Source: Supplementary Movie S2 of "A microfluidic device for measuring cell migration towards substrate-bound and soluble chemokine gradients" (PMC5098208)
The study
The authors build a PDMS microfluidic chip in which cells can be exposed to chemokine fixed to the surface, to diffusing chemokine, or to both, and track single mouse dendritic cells in it.

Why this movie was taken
It is the test with soluble chemokine. LPS-matured dendritic cells, grown from C57BL/6J mouse bone marrow, were loaded into a fibronectin-coated chamber (about 1100 µm long, 200 µm wide, with a side port at the middle of each long side). CCL19 diffuses along the chamber without flow, from a source channel at one short end to a sink channel at the other. Cells are seen in transmitted light; red is TAMRA-dextran (10 kDa), a tracer that stands in for CCL19. It does not label cells. Black boxes mark three regions, labelled CCL19 high (top), medium (middle) and low (bottom). The printed clock runs from 0 to 10800 s, about 30 s per frame. Scale bar 50 µm.

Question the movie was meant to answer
How do dendritic cells move as a soluble CCL19 gradient forms, and does this differ between the three regions?

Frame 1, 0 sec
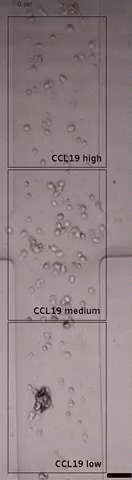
The cells are LPS-matured dendritic cells, the form that in the body leaves inflamed tissue for lymph nodes. Maturation raises CCR7, the receptor for CCL19. In other work, CCR7 signals through Gi proteins, and when more receptors are occupied on one side, Rac and Cdc42 bias actin assembly there while myosin II pulls in the rear. CCL19 also drives strong CCR7 desensitization and internalization, so a cell's response may depend on the absolute dose and its timing as well as on gradient steepness. CCL19 lacks the long, charged tail that anchors CCL21 to surfaces, which makes it a natural choice for a soluble cue.

The experiment asks whether cells begin to polarize and climb as CCL19 diffuses in, and whether high, medium and low exposure differ. With no flow, molecules this small should need tens of minutes to spread along the chamber.

The cells now look essentially unstimulated: no tracer gradient is evident, and most are rounded, singly or in small clusters, with only a few irregular outlines and no shared front-rear axis. They are densest in the middle region, near the side ports, probably because of loading. The dark clump in the low region is probably aggregated or dying cells. Motility cannot be judged from one frame.

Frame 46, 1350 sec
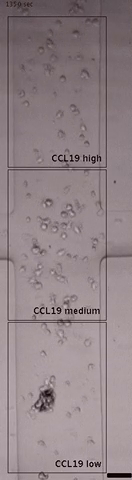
The dendritic cells are already crawling without any visible gradient, so this interval reads as basal random motility. Over about 22 minutes, cells in all three regions change position and neighbours, with no common drift toward the source end. Behaviour is mixed. Some cells stretch into a tapered shape and move off, and small groups come together and separate within minutes. A few round cells in the medium region hardly move, and one elongated cell there keeps its shape for over ten minutes without advancing, so polarity alone does not guarantee travel.

Spontaneous actin protrusion and myosin contraction, with some grip on fibronectin, probably drive this. The dark clump stays put while cells around it rearrange, fitting an inert core with living cells attached.

The round shapes noted at the start did not mean the cells were immobile. A 10 kDa tracer should cross a few hundred micrometres within this time, so its absence suggests CCL19 delivery has not begun, or is still below detection.

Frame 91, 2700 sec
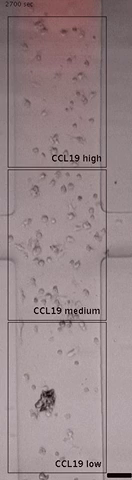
CCL19 delivery begins late in this interval, and it comes in pulses. The dextran appears abruptly at the source end at 2190 s, then jumps again at 2430 and 2640 s and fades between jumps as it spreads, so the source channel is probably refilled about every 4 minutes. By 2700 s it is plain to roughly the middle of the high region, with a barely detectable trace beyond. This spread fits diffusion of a 10 kDa molecule, and in another chip such a dextran diffused much like CCL19 (PMC9395945). The steepest gradient, and probably the first CCR7 engagement, should therefore be in the upper high region.

The dendritic cells show no collective turn toward the source yet: cells in the high and medium regions still have no net direction. In the medium region small groups come apart, clearly by 2160 s and before tracer is evident, but the typical spacing between cells does not change, so this is exchange of neighbours rather than dispersal. A large rounded cell stays almost in place throughout. Receptor signalling takes seconds to minutes, but directional bias needs longer to show as net displacement, so medium and low cells still probably serve as near-unstimulated controls.

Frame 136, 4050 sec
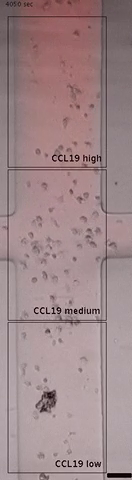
The first directional response appears in the upper half of the high region, within about 10 minutes of the first CCL19 pulse. From about 2730 s cells there average 3.6 ± 0.9 µm/min toward the source, and 14 of 16 that travel go that way, where none had a shared direction before. Individual cells climb at about 7 to 12 µm/min and many pass beyond the box, so the upper high region thins from about nine cells to five by 3750 s. This fits CCR7-guided climbing, since the same stretch has by far the steepest tracer gradient. Cells low in the high region have not followed: five of ten travelling cells head away, and several bunch at mid-height around 3600 to 3840 s.

The dextran fills the high region by about 3150 s, is faintly detectable level with the side ports by about 3300 s and obvious there by 3840 s, with only a trace in the low region. The source keeps being topped up about every 4 minutes, but these pulses are largely smoothed out by the lower high region.

Medium cells have no net direction. Some stretch or trail thin tails along differing axes, and a few enter a side port from about 3600 s, so this is motility rather than demonstrated chemotaxis. Tracer entering the ports probably also distorts the gradient locally.

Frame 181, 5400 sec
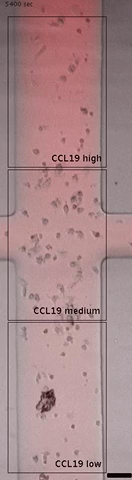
Dendritic cells in the high region keep climbing toward the CCL19 source, while the medium region gives at most a first hint of a bias. In the upper high region six of eight travelling cells head for the source, and some gain 70 to 80 µm at 6 to 7 µm/min. In the lower half the bias is weak, and a rounded cell near the lower edge barely moves for the whole interval. Receptor desensitization, poor adhesion or low viability could explain such cells.

In the upper medium region single cells climb well, one by about 100 µm at roughly 7 µm/min between 4350 and 5280 s, and groups gather above the ports from about 4740 s. Yet the cells there average only 0.7 ± 0.4 µm/min toward the source, and eight of 14 travelling cells go that way, so random crawling could still produce this. The gradient is already established here, so medium cells are slow to turn it into net travel. Several teardrop cells point a thin process toward the source, around 4350 to 4500 s and again near 5200 s, while the body hardly advances: polarity without travel.

Lower-medium and low cells show no common shift. Tracer is now plain in the low region, but its gradient there is several times shallower than in the medium region.

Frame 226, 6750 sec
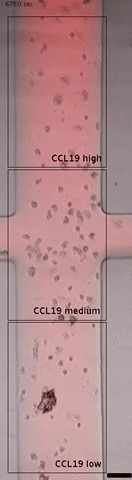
The dendritic cells' climb toward CCL19 strengthens in the high region and now includes its lower half, but has not clearly spread further down. In the lower high region eight of 11 travelling cells head for the source, and after about 6300 s cells there average nearly 5 µm/min. One large cell near its lower edge appears to advance about 100 µm between 5850 and 6750 s, roughly 7 µm/min. A compact round cell above the ports drifts only about 35 µm toward the source over the whole interval, so speed varies widely and a round shape does not exclude upward movement.

Upper-medium cells as a group show no net direction. Several lower-medium cells stretch lengthwise around 5640 to 6060 s, and one slides up along the wall to the port corner by about 6200 s, probably by protrusion followed by myosin-driven rear retraction. Others go the opposite way, so their bias is not clear. A clustered group beside the ports largely stays put, perhaps held by adhesion.

In the low region a few cells crawl in file along one wall away from the source, one by about 100 µm at 6 µm/min, although tracer is evident throughout. The wall probably guides them more strongly than the shallow gradient, so exposure alone does not ensure direction.

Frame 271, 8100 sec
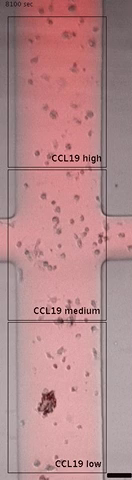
The dendritic cells now climb toward CCL19 as a loose cohort, the strongest sign of chemotaxis so far, and the bias reaches the upper medium region. A group above the ports at 6960 s enters the high region by about 7440 to 7650 s and is well inside it by 8100 s. The cells that can be followed cover about 150 µm at roughly 7 to 9 µm/min. All 12 travelling cells in the lower high region head for the source, and 11 of 15 in the upper medium region, where the mean is now about 1.7 µm/min. The large cell noted earlier keeps climbing. Persistence like this fits CCR7 signalling repeatedly renewing actin assembly up-gradient.

A round cell near the high region's lower edge stays put while others pass it, so the cause probably lies in the cell (adhesion, CCR7 level or viability) rather than lack of ligand.

One side port, visited earlier by a few cells, becomes busier from about 7440 s, with about five cells by 7650 s. Local gradients, random exploration or weak flow could explain this detour.

From port level downward there is no net climb. In the low region several round cells remain nearly fixed and some still descend along the wall, despite the tracer.

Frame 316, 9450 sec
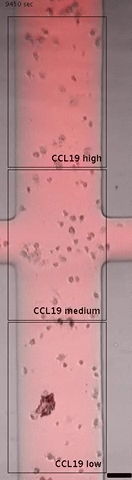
The dendritic cells keep climbing toward CCL19 in successive waves, so guidance persists even where exposure is highest. Several large cells in the lower half of the high region at 8100 s are near its top by 9240 to 9450 s. If these are the same cells, they gain roughly 150 µm at about 7 µm/min, and cells bunch beyond the box at the source end. CCR7 desensitization therefore has not visibly stopped them, probably because receptor recycling keeps enough signalling for comparison across the cell.

Upper-medium cells line up near the boundary around 9000 to 9240 s, and some appear to cross by 9450 s. Another small group climbs from the ports more slowly, at about 3 µm/min. The cluster beside the ports and the round cell near the high region's lower edge still hardly move.

Low-region cells instead spread sideways, several gathering along one wall without a common climb. Wall contact could hold or guide them where the gradient is probably too shallow to dominate.

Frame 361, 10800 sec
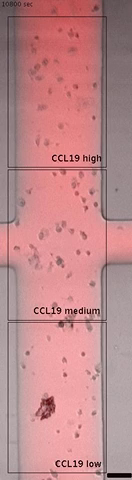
The dendritic cells are still climbing at the end of the recording while CCL19 exposure is still rising: the dextran gains about a tenth in the high region and a fifth in the low region, and the source is still pulsed about every 4 minutes. The slope changes little, so cells follow a persistent gradient on a rising background. Travelling cells move toward the source in 12 of 13, 15 of 15 and 10 of 10 cases in the upper high, lower high and upper medium regions. Above the ports a loose group gathers by 10350 s and advances at about 7 µm/min. The source-end bunch thins, probably as cells move out of view.

The round cell near the high region's lower edge, fixed until about 10320 s, becomes tapered by 10380 s and elongates as another cell reaches it. By 10650 s two cells lie above that spot, and both move up. It was therefore probably alive and capable of polarizing, though which of the two it is remains uncertain.

Polarity again does not guarantee travel: a dark cell at port level stretches by 10350 s and is round by 10560 s with almost no net climb. The side port empties by about 10140 s.

The clusters beside the ports and at the medium–low border persist. Low-region cells rearrange along the wall without a clear common climb, despite strong tracer.

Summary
Mature dendritic cells crawl spontaneously, and a CCL19 gradient probably biases this motility through CCR7: actin assembly favours the up-gradient side while myosin retracts the rear. The molecular steps come from other work; the movie shows only shape, position and tracer. Until 2190 s cells rearranged without common direction and without tracer. Tracer then arrived in pulses about every 4 minutes and spread diffusively, filling the high region by about 3150 s, becoming obvious at the side ports by 3840 s, and present as a trace in the low region from about 3200 s. It was still rising everywhere at 10800 s. Upper-high cells began climbing from about 2730 s, within 10 minutes of the first pulse. Lower-high cells joined at about 5900 to 6300 s and upper-medium cells clearly at about 6800 s; individual cells climbed at about 5 to 10 µm/min until the end. The chamber slipped about 12 µm away from the source late on, so this climb is not image drift. Lower-medium and low cells showed no clear common climb.

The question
The movie answers largely. As the gradient forms, cells change from undirected crawling to a source-directed bias that spreads down the chamber over about an hour. By 8130 to 9480 s, 41 of 43 travelling cells in the high and upper medium regions head for the source, against 22 of 40 before delivery. In the low region the split stays close to even, and from about 5600 s some cells even crawl away along a wall. Steepness probably matters more than dose: at the end, low-region tracer exceeds the level at which upper-high cells were already climbing at 4050 s, but its gradient is about five times shallower than in the high and medium regions. Brightness is only a proxy for concentration, cell identities may switch where cells touch, and there is no uniform-CCL19 or tracer-only control, so this is a strong hint rather than proof.

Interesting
First, a round cell near the high region's lower edge stayed put from 4050 s to about 10320 s while others passed it. It then tapered and elongated as another cell reached it, and two cells left that spot upward. Ligand was there all along, so its own state, such as adhesion, CCR7 level or recovery of polarity, probably held it back; contact may have helped. I am confident of the long arrest, less of which cell left. CCR7 and actin reporters with tracking would test it.

Second, cells climbed for two hours although the source was pulsed and CCL19 desensitizes CCR7 in other work (PMC8914285). In another device, CCL19 waves of 2 to 30 minutes without a standing gradient gave no persistent migration, while a stable gradient did (PMC9395945). Here the pulses ride on a standing gradient and fade with distance, and climbing speed did not clearly follow the pulse cycle. Spatial comparison across the cell, with receptor recycling, could explain this, but the rising level leaves temporal sensing open. Holding the level constant at the same slope would separate them.

Third, shape and travel uncouple: upper-medium cells pointed thin processes toward the source without advancing around 4350 to 5200 s, and a port-level cell elongated by 10350 s and rounded by 10560 s with almost no climb, while a round cell advanced about 35 µm from 5400 to 6750 s. Weak traction may limit some cells. Confidence is moderate for these few cells; actin reporters, traction measurements and varied fibronectin would test it.

